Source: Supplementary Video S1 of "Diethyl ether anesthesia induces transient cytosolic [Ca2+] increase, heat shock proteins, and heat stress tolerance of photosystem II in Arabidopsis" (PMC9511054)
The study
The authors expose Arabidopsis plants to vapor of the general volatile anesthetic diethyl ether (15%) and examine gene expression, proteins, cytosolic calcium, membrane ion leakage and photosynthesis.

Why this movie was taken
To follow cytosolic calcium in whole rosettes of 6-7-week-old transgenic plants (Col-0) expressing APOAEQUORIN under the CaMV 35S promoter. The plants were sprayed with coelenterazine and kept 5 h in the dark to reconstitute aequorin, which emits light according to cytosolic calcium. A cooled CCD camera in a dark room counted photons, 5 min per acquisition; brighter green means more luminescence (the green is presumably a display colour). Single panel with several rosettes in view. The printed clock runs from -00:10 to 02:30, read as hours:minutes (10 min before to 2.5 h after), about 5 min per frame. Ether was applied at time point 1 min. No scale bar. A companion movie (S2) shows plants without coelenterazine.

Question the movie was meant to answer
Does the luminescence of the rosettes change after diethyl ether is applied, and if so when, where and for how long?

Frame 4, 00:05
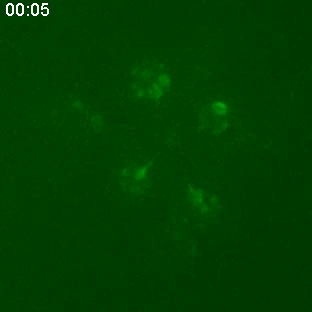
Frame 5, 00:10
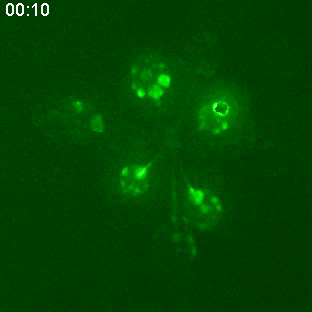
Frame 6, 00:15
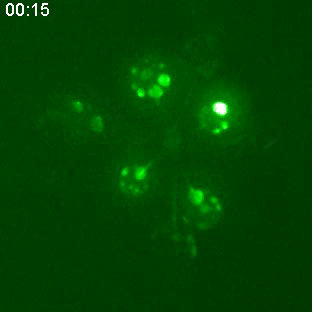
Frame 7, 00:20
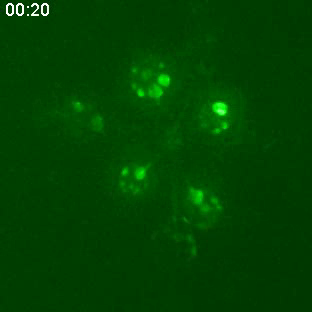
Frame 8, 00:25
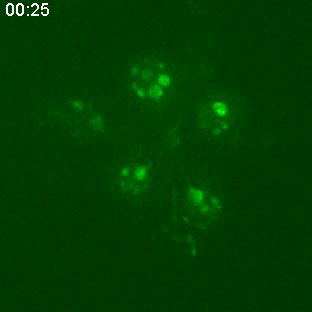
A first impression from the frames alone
One point on the leaf margin is active before ether and flares again about an hour after it. Frames: the outer margin glows at -00:10, and at -00:05 the light narrows to a point that is gone by 00:00. From 00:55 to 01:10 a compact point stands at almost the same place relative to the patch, then weakens at 01:15. The whole-leaf ether response comes between these episodes, so the later flare is not explained by that response fading. In the same interval the inner side of the patch, not this margin, holds its light longest. Inference: a small damaged or hydathode-like site may be persistently irritable, keep charged aequorin in reserve, or oxidize coelenterazine repeatedly. The same leaf also gives the strongest ether response, so local injury could have primed it, but this is one leaf.

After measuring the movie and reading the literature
One leaf spot glows before and during ether
On one Arabidopsis plant, a spot about a tenth of a leaf wide glowed before ether, could not be seen separately while the general ether response faded, and a point at or within about two pixels of it shone for about 25 minutes an hour later; whether it is the same tissue, and whether the light is calcium, cannot be told.

Tests missing first: no coelenterazine-treated plant without aequorin, no plant without ether, no raw counts, no bright-field image. Cause therefore stays open, and every claim rests on 1 site in 1 plant.

What is seen. The movie shows one rosette; the 'rosettes' are leaves. On the right-hand leaf, just inside the outer side of the brightest patch, lies an extra light source. It is a 9 by 4 pixel band at -00:10, a point at -00:05, and only a weak excess at 00:00. The ether response then saturates the display. As that fades (00:25-00:50), this place falls with the patch and is dimmer than the inner side. At 00:55 it jumps from 56 to 128 grey levels, reaches 167 at 01:10, 82 at 01:15, then tails off, while its own patch and other leaves keep falling. The late point stands 70-101 above surroundings against noise of about 3. The observation is real.

Is it one place? Registered on the patch body, the early point and the mean of five late frames are 1.58 pixels apart, under a spot width but beyond the late scatter of 0.35-0.55. Random placement would come that close for about 4% of patch pixels. Same place is likelier than two neighbours, but not shown.

Artefact. Five exposures exclude a cosmic ray and S2 excludes a permanent hot pixel. An intermittent pixel is not excluded: the spot is near the size of one-frame points elsewhere, although the early band and the tail argue against it.

Meaning. I favour irritated or damaged tissue (50%), light source undecided. S2 has no flares, and a quarter-strength copy would have been found, but it lacks coelenterazine and so cannot separate aequorin calcium light from coelenterazine oxidised by superoxide. Ether is also reported to inhibit aequorin. A feeding animal is possible but should be immobilised. Hydathode, aequorin reserve and injury priming have no support.

In print. Fig. 6A's 60-min panel faintly shows the spot unmarked, and Fig. 6B averages the rosette; the text does not mention it. Nearest are secondary calcium rises at aphid sites and wound luminescence reactivated by heat. What is left as new is recurrence during an ether experiment, once.

Value. Small: rosette averages hide focal events, and a coelenterazine-only control is missing.

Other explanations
Probabilities sum with the 50% above; calcium versus ROS lies inside it.
1. Two separate neighbouring sites in the same patch, each briefly active, 22%. For: 1.58 px offset, frame 1 a band and the late source a point. Against: chance nearness about 4% by patch area if the sites were placed at random.
2. A small animal feeding or moving, 13%. For: aphid settling about 20 min with local and sometimes secondary calcium rises (PMC5614317). Against: ether should immobilise it (established knowledge); none is seen.
3. Intermittent pixel or other detector fault, 9%. For: spot size near that of one-frame points. Against: band in frame 1, gradual tail, position in the patch. S2 quiet at those pixels (0-6 grey) excludes a permanent hot pixel only.
4. Wound or delayed chlorophyll emission without coelenterazine, 4%. For: known to be local (PMC535552). Against: no flare in 1 S2 plant; its fixed tip point is dimmer and steady.
5. Fading ether response or compression, 2%. Against: 56 to 128 in one frame while the patch and other leaves kept falling.
ROS oxidation of coelenterazine (inside the 50%): for, coelenterazine emits with superoxide and can react with peroxynitrite (PMC4709142), and ether is stated to inhibit aequorin (PMC10975207); against, no direct evidence.
Pre-ether light may partly follow handling: other leaves also fell over frames 1-3, 39 to 32 and 53 to 46.

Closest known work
Nearest: PMC5614317 (opened), aphid feeding sites in Arabidopsis GCaMP3 leaves. Same: local calcium rise lasting minutes, secondary increases at a site in some leaves. Differs: known insect, fluorescence, detached leaves, no ether. Left as new: only that a local light point reappears at nearly one place about an hour into an ether experiment, in one plant.
PMC535552 (opened): wound luminescence confined to damage, decaying over an hour or more, reactivated by heating hours later; chlorophyll origin, no coelenterazine.
PMC4016300 (opened): two wound calcium peaks within about 30 s, then ROS; a much shorter time scale.
PMC8700420 (opened): aphid punctures, rings of about 30 s; cites about 10-min feeding-site signals.
PMC4709142 (opened): coelenterazine light from superoxide, mammalian cells.
PMC10975207 (opened): ketamine and heat wounding in aequorin plants; states ether blocks systemic signals and inhibits aequorin.
PMC3927637 (opened): whole-leaf GFP-aequorin salt responses; no recurring spot in passages read.
Not opened, search results only: PMC8904797, PMC10511701, PMC6943698, PMC10582025.
No paper on a recurring focal luminescent site under ether appeared in searches 15-17, 20-22, 26, 27, 30, 33; the search covers titles and abstracts only.

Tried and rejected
Rejected: cosmic ray (5 consecutive frames), permanent hot pixel (quiet in S2), consecutive duplicated frames (none), whole-image brightness jump, fading ether response, flares without coelenterazine (0 in S2 with spike-in recovered).
Not rejected: two neighbouring sites, intermittent pixel, animal.
Went against my reading: registered offset 1.58 px larger than the late scatter; spot size near one-frame points; spot not on the outline of the patch at the threshold used (all). Other points did not recur. An off-plant event at (274,2) in frame 1 could not be fitted. First script failed, rerun as a check.

